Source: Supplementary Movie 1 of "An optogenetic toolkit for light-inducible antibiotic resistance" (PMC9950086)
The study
The authors build Escherichia coli (MG1655) constructs meant to place antibiotic resistance genes under optical control. A split Cre recombinase with blue light-responsive Vvd domains (OptoCreVvd2) is designed to cut out a loxP-flanked transcription terminator lying between a promoter and a resistance gene. They test constructs for four antibiotics.

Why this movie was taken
It follows individual cells of the kanamycin strain, OptoCre-knt, integrated in the chromosome with the medium-low promoter P* and strong ribosome binding site R. Cells sit on agarose pads of minimal medium with 400 µg/mL kanamycin and IPTG (to produce the split Cre) at 30 °C. Left panel: kept in the dark. Right panel: blue light from an LED ring above the stage, starting immediately after cells are put on the pads. Images are greyscale at 100x; no fluorescent marker is described and cells appear dark on grey at the start. One frame every 15 min; the printed clock runs from 0 to 19 h. Scale bar 10 µm.

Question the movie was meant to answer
How do cells carrying this construct behave over time on kanamycin, with and without blue light?

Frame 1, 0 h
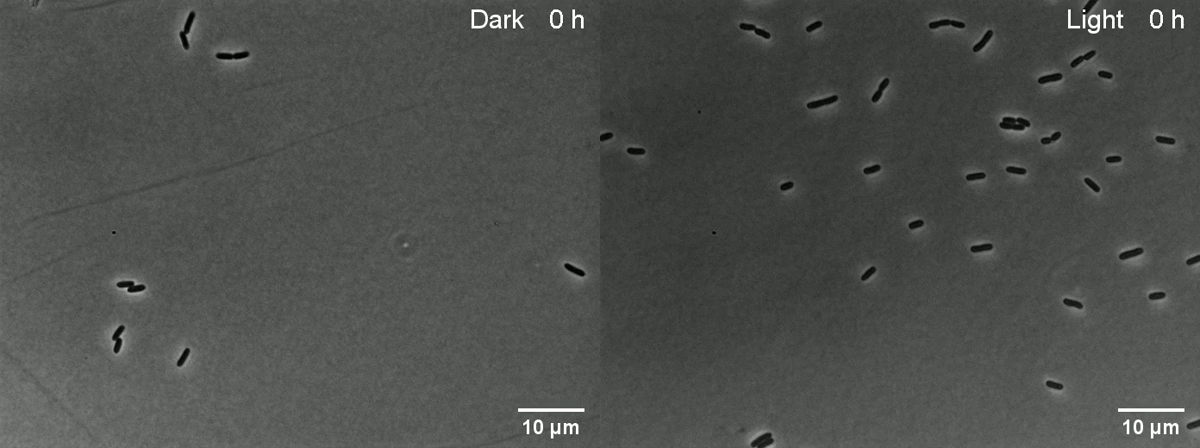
These E. coli cells carry a resistance gene that should stay nearly silent until light triggers a permanent DNA edit. IPTG makes them produce the two Cre halves. Blue light should make the fused Vvd domains dimerise, reassembling a recombinase that cuts out the loxP-flanked terminator, so that transcription from P* runs on into knt. Its product, presumably a nucleotidyltransferase, would inactivate kanamycin by attaching a nucleotide to it. Kanamycin is known to bind the 30S ribosomal subunit and cause misreading and failed protein synthesis, so light-exposed cells face a race: they must recombine, transcribe and translate Knt while the drug attacks the ribosomes that make it. Dark cells test how tightly the terminator and split Cre prevent leaky resistance.

At 0 h neither the drug nor the light has had time to show an effect. Cells in both panels are short, uniformly phase-dark rods, implying intact envelopes and dense cytoplasm, although this does not prove viability. Several are constricted or lie end to end as pairs, so they were probably growing and dividing before they reached the pad. The lit field starts with several times more cells, so the fate of each cell and its descendants is a fairer comparison than total numbers.

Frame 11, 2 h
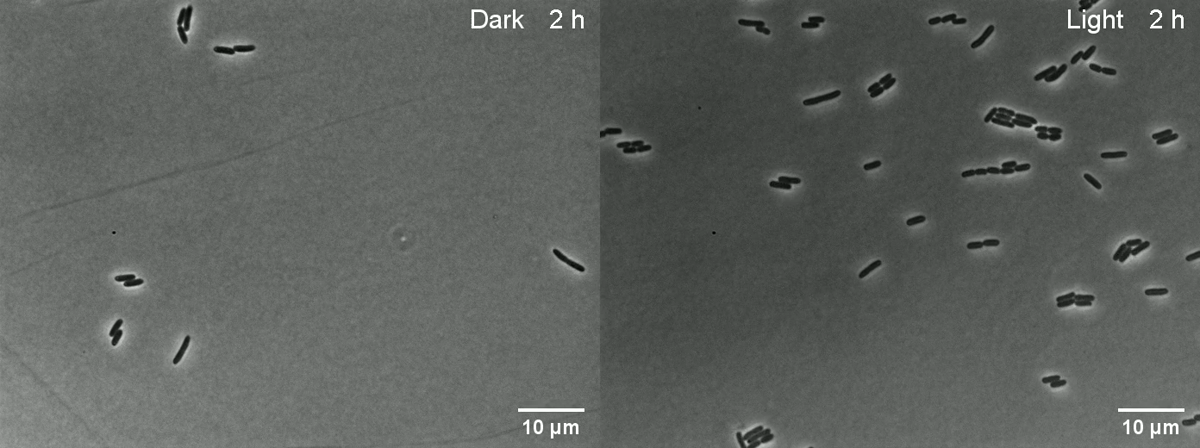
Growth and division continue in many light-exposed cells despite kanamycin, while most dark cells elongate only slowly and rarely divide. Several lit founders have become clusters of about four cells. One short cell nearly doubled in length, divided late in the interval, and its daughters slid side by side. Its ribosomes must therefore still be making enough protein for growth and septation. In the dark, the two isolated rods lengthen by a little over half without separating and three pairs stay as pairs; only the uppermost pair gains a cell, within the first 1.25 h.

The earliest lit divisions, within the first hour, were probably already under way and need not reflect resistance. The later ones fit Cre excision and Knt production beginning in time, but slow drug uptake or a difference in starting growth state could also contribute, especially with so few dark cells.

The lit population is already uneven: some cells hardly grow and others elongate without dividing, perhaps because they have recombined late, or not at all. One lit cell, lying beside a dense, elongating sister, has stopped growing and turned slightly paler, possibly an early loss of contents. No dark cell has visibly lost its phase-dark contents.

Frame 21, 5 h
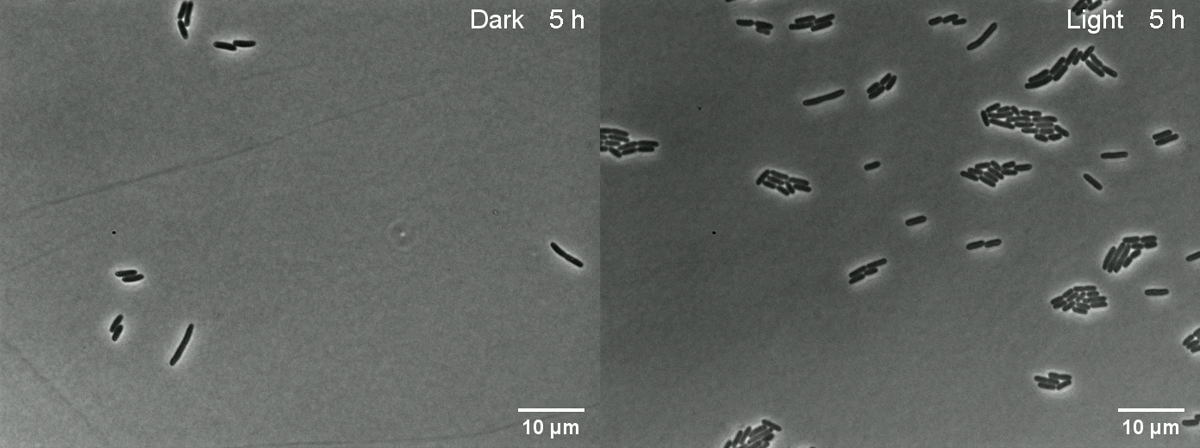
The lit population is splitting into two states: some lineages proliferate in kanamycin while their neighbours have almost stopped growing. A cluster of about four cells reaches about twelve, and the well-separated colonies double their area every 1.6 to 2.1 h, which is plausible for minimal medium at 30 °C. Nearly every cell in such clusters keeps growing, as expected if excision is inherited and Knt protects all descendants, though no reporter shows recombination directly. One isolated rod elongates first and divides only near 4 h, possibly a late switcher.

Several lit singles, one pair and one group of four hardly change, so light alone does not rescue every cell. They may have had too little split Cre, or lost translation before making enough Knt. One stalled lit cell fails further: it fades to little more than half the phase contrast of its dense sister, which fits gradual loss of cytoplasm through a damaged envelope, although its outline persists.

Dark cells are almost all arrested; one rod lengthens by roughly half without dividing, suggesting residual synthesis. Sustained lit growth weakens the leftover-division and slow-uptake explanations. The other arrested cells stay phase-dark, so they have not lysed, but could be dead or merely inhibited.

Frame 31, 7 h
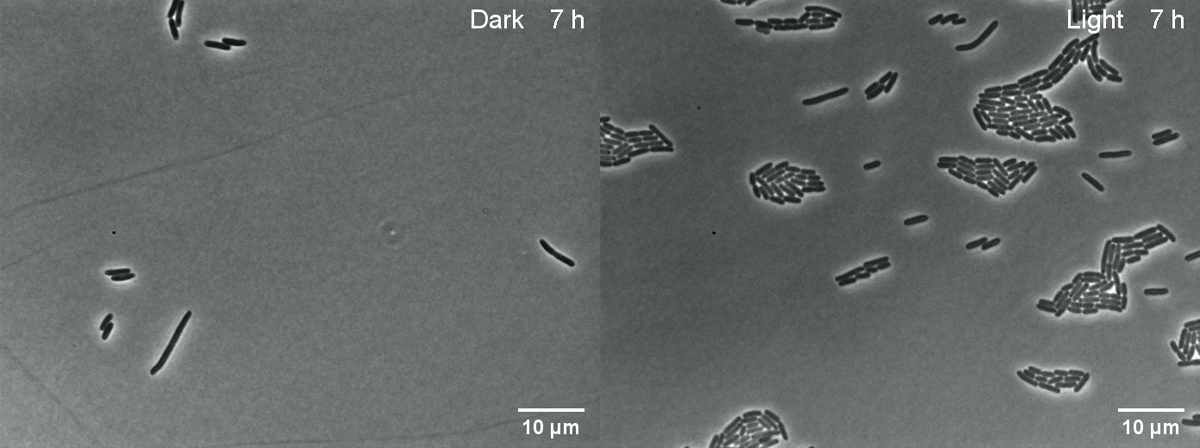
Resistance now looks stable and heritable in the lit, proliferating lineages. The isolated central colony expands almost threefold to about twenty cells, a doubling every 1.7 h or so, with no sign that kanamycin is catching up. Expanding neighbours grow into contact, and their cells pack and rotate as they push one another.

Many lit cells that do not proliferate are not fully arrested. Several isolated rods that had hardly changed before lengthen by about a fifth, a curved rod near a growing colony by about a third, and a group of four stops dividing while its members lengthen slightly. At least two singles stay the same size. Slow elongation without division suggests translation that is limited rather than abolished, from weak or late Knt, drug tolerance or residual synthesis. The early divisions I described therefore did not all signal lasting resistance. The fading lit cell loses still more contrast, while its sister stays dense.

In the dark, one rod grows by roughly 60%, to about 11 µm, without visibly dividing, while the others gain about a tenth at most. Such sustained growth requires considerable protein synthesis. Leaky recombination or terminator read-through could explain it, as could drug tolerance; a division defect may accompany partial ribosome inhibition.

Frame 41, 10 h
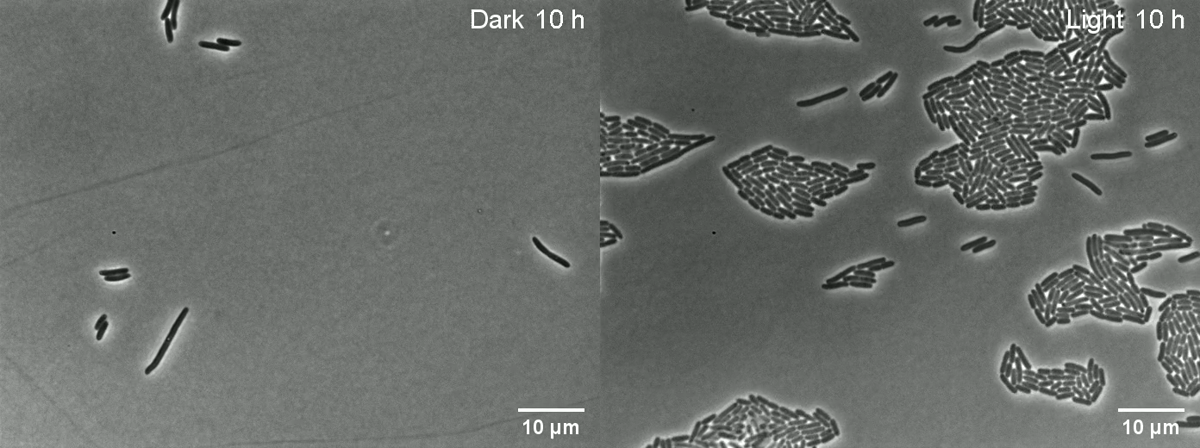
The resistant lit lineages keep multiplying, so the population increasingly consists of descendants of the founders that escaped kanamycin early. The isolated central colony grows from roughly twenty cells to about fifty, its area doubling every 1.6 h or so. Other colonies expand more slowly, and one small stack takes about three hours to double as it fans out. Differences in Knt level or in damage suffered before protection could explain this spread. Two neighbouring colonies meet near 9 h and fuse, their cells turning as growth pushes them together.

Most non-dividing lit rods keep elongating, by a fifth to a third, before any colony touches them; the curved one exceeds 10 µm as a colony reaches it. They make envelope and protein but do not divide. Colonies also reach two singles that had stayed short, one now tilted against its neighbours, and neither visibly elongates or divides. Contact therefore gives no obvious rescue so far. The fading lit cell has lost nearly all its contrast, becoming a ghost that has probably released its cytoplasm.

In the dark, the long rod has almost stopped at between 11 and 12 µm, undivided, while others gain about a tenth. This makes established resistance in the long rod less likely; residual synthesis, tolerance or weak read-through that eventually failed fits better. No dark cell visibly lyses.

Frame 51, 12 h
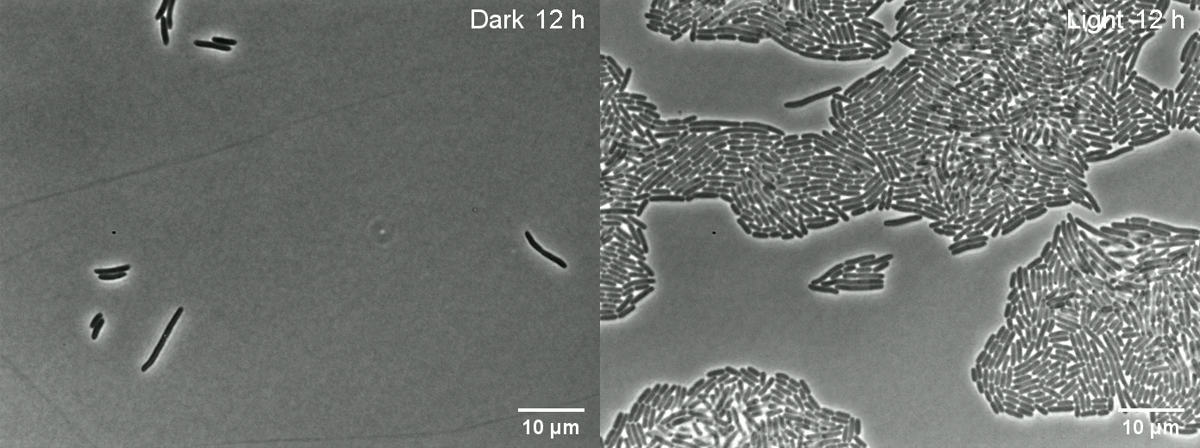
The resistant lit lineages keep growing into one another, and crowding now shapes them as much as kanamycin does. The cells cover nearly twice the area they did at 10 h, partly through entry from beyond the field. The isolated central colony joins its left neighbour near 11 h and the large colony soon after, while two lower-right colonies close the gap between them.

In the large colony, overlapping cells appear first in the crowded interior and spread, so growth pressure is probably forcing cells into a second layer. Paler interior cells need not be lysing, since crowding and focus alter phase contrast.

Advancing colonies push and partly absorb the non-dividing lit cells, several of which are still lengthening: one single reaches about 6 µm and another about 8 µm, and both members of a pair extend. The small stack nearly doubles its area, more slowly than the main colonies, with some cells about 7 µm long. Growth thus outpaces division in these cells, as expected if protection is partial.

Dark cells also elongate slowly: the curved isolated rod, the left pair and a longer member of the top-right pair gain about a tenth to a fifth without dividing. Their growth shows that residual elongation needs no resistant neighbours. The long straight rod instead stops and shrinks slightly, with a small bright spot near mid-cell, perhaps from failing turgor or an inclusion. No dark cell visibly lyses.

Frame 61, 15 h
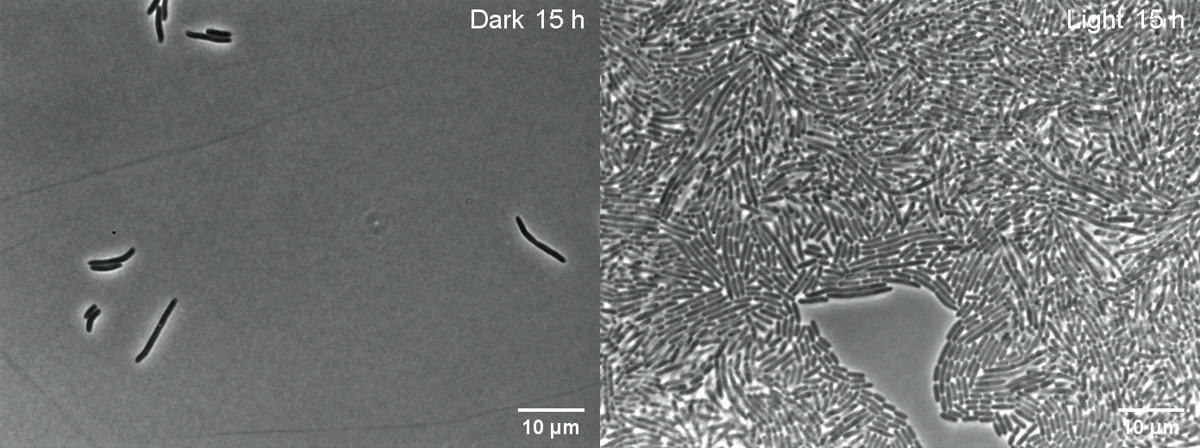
The resistant lit lineages close most of the remaining space, so sustained growth has turned separate colonies into a nearly continuous, kanamycin-tolerant population. Colonies meet at about 13 h, and by 15 h only one shrinking gap remains in view. Cells along seams fan out or turn parallel to one another as growth pushes from several sides. Overlap and blurred outlines spread, so more cells are probably being forced into second layers.

The small stack is still expanding when the colony front reaches it just before 14 h, and is then pressed into the colony edge. Two of its cells facing the gap stay recognisable for a while and lengthen from about 7 to 9 or 10 µm without visible division, so the stack was slow but not arrested. Its growth began before contact and cannot be credited to rescue by neighbours.

Dark elongation becomes more obvious. The curved isolated rod and the longer member of the top-right pair lengthen by about a fifth to a quarter, and the longer member of the left pair by more than a third, bending as it extends. None visibly divides. They still make envelope and protein, through tolerance or weak leaky Knt. The long straight rod stays unchanged, and no dark cell forms a colony.

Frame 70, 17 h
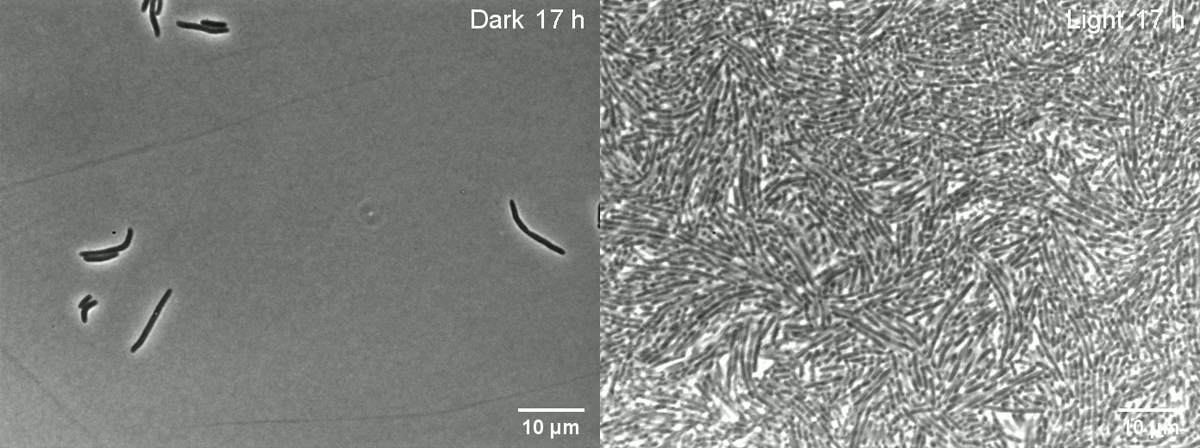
The resistant lit population has run out of open surface, so further growth has to go into reorientation and extra layers. Cells close the last gap within roughly the first half hour, too fast for division at the gap's edge alone; the surrounding mass probably pushed them in. Aligned bundles then keep sliding and bending past one another. Crossing rods and small dark dots among them suggest cells overlapping and perhaps tilting upright, although shorter cells or defocus would look similar. Single lineages can no longer be followed, so I cannot tell whether doubling slows as nutrients or oxygen run low. No widespread loss of phase-dark cells shows kanamycin catching up.

In the dark, the curved isolated rod lengthens by another fifth and the longer member of the left pair by nearly a third, to about 10 µm, both bending further without visible division. The longer member of the top-right pair gains somewhat less. This supports slow residual synthesis in several cells rather than complete arrest or established resistance. The long straight rod stays unchanged and unlysed.

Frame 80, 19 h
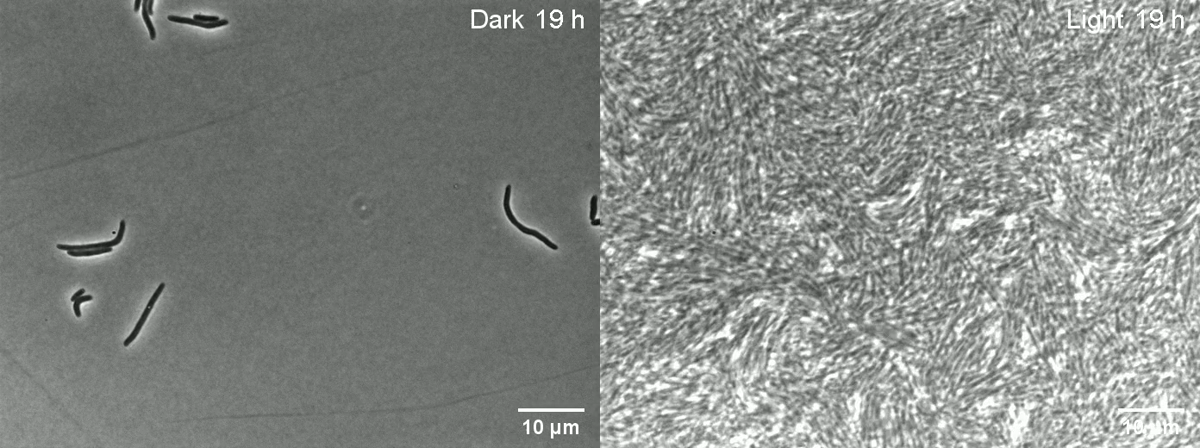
The light-exposed, kanamycin-resistant population reaches a crowded standstill. Outlines blur as rods overlap in several directions, consistent with layering, though focus may contribute. Rearrangement then slows sharply from about 18 h: neighbouring cells shift by roughly 0.2 µm per 15 min near 17 h, but by only about 0.03 µm at the end. The central bundle keeps roughly its place. Either the visible cells are jammed while any growth continues above them, or growth itself is fading as nutrients or oxygen run low; this view cannot separate the two. Kanamycin causes no visible collapse.

In the dark, the longer member of the left pair extends by about another quarter, to about 12 µm, and its shorter partner now lengthens too. The curved isolated rod and the longer member of the top-right pair gain somewhat less, and none visibly divides. The straight rod stays unchanged. Several dark cells therefore still synthesise protein and envelope, but none forms a colony in 19 h.

Overall, light permits lasting, heritable growth in some lineages, consistent with Cre excision and Knt production, although this movie shows neither directly. Other lit founders stayed short or elongated without dividing, so activation was incomplete, too weak or too late for them.

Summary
OptoCre-knt is designed so that blue light joins two Cre halves, which cut out a terminator and let P* drive knt; Knt presumably inactivates kanamycin. Intact rods start both panels at 0 h. By 2 h, many lit cells divide while dark cells mostly elongate slowly. By 5 h, the lit founders have split into proliferating lineages, doubling roughly every 1.6 to 2 h, and neighbours that stall, some after one or two divisions. This fits a race between Knt production and ribosome inhibition, with a permanent DNA edit protecting all descendants. Many stalled lit cells later elongate slowly without dividing, a few stay short, and one fades to a ghost by 10 h. The main colonies start merging between 6 and 9 h, are nearly continuous by 15 h and close the last gap by about 15.5 h. Crowded cells then overlap, probably in layers, and their movement nearly stops by 19 h. Dark cells form no colony. One rod exceeds 11 µm by 10 h, then stops; at least three others keep lengthening and bending to 19 h without visible division, so some biosynthesis persists. No dark cell visibly lyses.

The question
On kanamycin, many lit cells establish sustained growth and fill the field, whereas dark cells survive structurally but do not proliferate. The 5 and 10 h frames show this best, because founders and their descendants can still be followed; 15 and 19 h show the final contrast. The movie answers the behavioural question clearly for these fields, but the mechanism only partly. It shows neither excision nor Knt, and has no lit strain lacking Cre or knt. The dark field holds far fewer cells, and colonies also enter the lit field from outside. Lack of dark growth into colonies does not prove death.

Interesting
1. Lit founders diverge by 5 h, and some stall after early divisions. Differences in split Cre level, excision timing or prior drug damage could explain this. The divergence is certain, its cause unknown. An excision-dependent fluorescent reporter, followed from before kanamycin exposure, would test it.

2. Some dark cells lengthen up to about fourfold without visible division, and members of the left and top-right pairs differ strongly. Partial ribosome inhibition may block division more than elongation, or weak knt read-through may sustain synthesis. I am confident of the elongation, unsure of the cause. FtsZ and DNA labelling, a strain lacking knt, loxP-junction PCR and drug washout would separate these.

3. Several non-proliferating lit cells also elongate, two- to threefold, starting before resistant colonies touch them, while two short singles show no growth when first reached. Weak or late Knt, residual translation, or local drug removal by neighbours could contribute; dark elongation shows that neighbours are not required. Confidence in the elongation is high, in its cause low. Co-culturing differently labelled sensitive and resistant cells across kanamycin doses and densities, with drug washout, would distinguish these.

